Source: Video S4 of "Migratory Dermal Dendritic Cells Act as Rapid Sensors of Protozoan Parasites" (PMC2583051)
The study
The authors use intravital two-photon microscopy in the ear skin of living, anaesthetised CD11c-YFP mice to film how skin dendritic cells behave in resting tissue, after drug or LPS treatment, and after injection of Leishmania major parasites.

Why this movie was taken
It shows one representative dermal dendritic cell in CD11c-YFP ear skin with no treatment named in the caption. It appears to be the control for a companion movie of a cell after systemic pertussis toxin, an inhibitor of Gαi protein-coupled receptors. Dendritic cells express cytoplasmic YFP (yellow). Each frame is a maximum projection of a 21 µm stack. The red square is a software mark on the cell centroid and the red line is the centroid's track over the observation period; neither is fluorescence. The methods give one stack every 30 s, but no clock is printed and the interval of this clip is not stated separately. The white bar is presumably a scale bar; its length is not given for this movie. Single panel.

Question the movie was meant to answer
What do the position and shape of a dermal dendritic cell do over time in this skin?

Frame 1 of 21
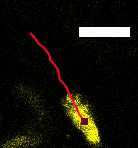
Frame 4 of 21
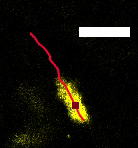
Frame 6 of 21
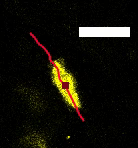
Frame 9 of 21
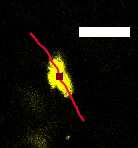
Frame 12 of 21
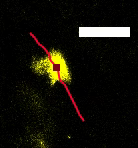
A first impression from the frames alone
The rear advances almost steadily while the front moves in bursts. Seen: by eye, the trailing end of the main body is drawn up by a similar amount in most intervals, including when the front stalls (3-4), forks or competes with the flank lobe (10-14). The front alternates: almost no gain in 1-2, a large gain in 2-3, little in 3-4, a large gain in 4-5, then long stalls and renewed bursts in 19-21. The centroid inherits the front's bursts and cytoplasmic redistribution. Known: in amoeboid leukocytes, rear actomyosin contraction can drive translocation while the front explores. Inference: persistence here may come from a steady rear motor, with the front choosing only the route. That would also explain how direction survives repeated branching, a point the notes describe but do not explain.

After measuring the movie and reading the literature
A crawling skin cell's rear is not steady
In one migrating skin dendritic cell the front really does stall and surge, but the rear's own steps vary about six times more than measurement noise, so the movie does not show a steady rear motor; the front is somewhat more variable than the rear here and in several other cells, but in this cell that difference is not statistically firm.

What cannot be tested comes first. This is one cell over 20 intervals, in projection, with cytoplasmic YFP only. Myosin, force and the cause of persistence are out of reach, so the 'steady rear motor' is untested as a mechanism. Its kinematic premise can be tested, and fails.

The cell crawls for 10 minutes; Fig 4A prints 0:00-10:00 on it. Projected on the path, its front moves by -0.8 to 13.6 px per frame, with real stalls and surges at most frames the first reader named; noise is about 0.5 px and nothing drifts.

The rear is not steady. Its steps run from -0.2 to 10.3 px, with an SD of 2.7 (95% CI 2.1-4.0) on a mean of 5.4 against noise near 0.4 px. It stops at 18-19, when a lobe appears at its flank, then leaps 9.7 px. The front is 1.44 times as variable, but the interval is 0.85-2.2 and most tests are not significant. The test would have found a rear SD of 2 px or less at least 81% of the time; it had only 34% power for the difference observed, so a modest contrast remains open.

One point survives: the rear advanced in 5 of 5 front stalls, or 7 of 7 at a looser cutoff. Its apparent slowing during stalls depends on the cutoff, so I withdraw it. The ends show no fixed delay, though in a window chosen afterwards they stepped together. The centroid follows both ends about equally.

Elsewhere, the front was the more variable end in S3 A, mostly S3 B, S5's second half under PTX and one S7 cell after LPS, but not in S11; S3 C and D depended on settings. Only the S7 cell had a rear CV near 0.5. That is evidence for a modest front-rear contrast, not for a steady rear.

The simplest reading is the ordinary amoeboid cycle: the cell shortens by about 17 px while the front forks and then regains about 12. Length as a buffer is inference, and rear steps did not depend on length beyond a shuffle null.

The paper describes lamellipodia, uropod-like tails and amoeboid crawling but plots centroid velocity and displacement. Rear-driven, speed-fluctuating dendritic-cell migration is published with myosin imaged (PMC4491822); leukocyte search and run is known in vivo (PMC9225946). What is new is only edge statistics from too few cells, so I score it low.

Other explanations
1) Steady rear motor, front choosing only the route (first reader): FOR, rear advances in every front stall, no fixed-delay following, and one S7 cell with rear CV about 0.5 and front twice as variable. AGAINST, rear SD 2.7 with CI 2.1-4.0 against noise near 0.4, stop at 18-19, not reproduced in S3, S5 or S11. No motor or perturbation data. About 7%.
2) A modest real asymmetry, front edge more variable than rear, without a steady rear: FOR, direction shared by S4, S3 A, S3 B mostly, S5 second half, one S7 cell. AGAINST, the S4 CI includes 1, S11 reverses, S3 C and D change with settings. About 65% as a description; compatible with the best explanation and expected where branching is at the front.
3) Dim front harder to segment: FOR, front noise slightly larger (0.45-0.52 against 0.31-0.36 px). AGAINST, too small for SD 3.9 in S4. It does inflate S5 first half and some S3 and S7 runs. About 5% as the whole cause here.
4) Drift or repeated frames: excluded.
5) Movement in z hidden by the 21 um projection: cannot be excluded for single steps.

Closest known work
Nearest: PMC4491822 (passages opened). Immature dendritic cells in microchannels alternate fast and slow phases; myosin IIA at the rear goes with fast motion, at the front with slow motion; blebbistatin at the rear slows cells. Same: irregular DC crawling with rear contractility as driver. Differs: in vitro, whole-cell speed, myosin seen. Left as new: only separate front and rear step statistics in resting dermis, too few cells to establish.
PMC9225946 (passages opened): leukocyte search and run in zebrafish, front or rear actin enrichment tracking slow or fast motion; differs in cell and wounding.
PMC13015316 (preprint, passages opened): mouse neutrophils, front expansion related in time to rear contraction, rear myosin load tied to protrusion persistence; differs in cell and reporter.
PMC5863766 (opening passages): edge displacement separates front- and rear-driven starts in Dictyostelium.
PMC11970720 (search text only): summarises DC flowing and squeezing. PMC7380942 (abstract only): front oscillations with high rear RhoA. PMC7725310 (abstract only): pseudopod start and stop kinetics.

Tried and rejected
Drift and repeated frames. Segmentation noise as the cause. Fixed-delay following, lags -4 to +4. Length-dependent rear step against a shuffle null: not above null. 'Rear slows during front stalls': withdrawn, lost at a cutoff of 3 px or more. Opening radius 4 px at thresholds 120 and 160 broke the cell (rear SD 7-12) and was discarded. S3 C and D and S5 first half change with threshold or path. S7 cell at (186,268): elongating, rear 1.3 against front 3.5 px per frame with front SD 9.1, not a clean crawler. Masks in S3 A, B, D were inspected; S7, S5, S11 masks were not.

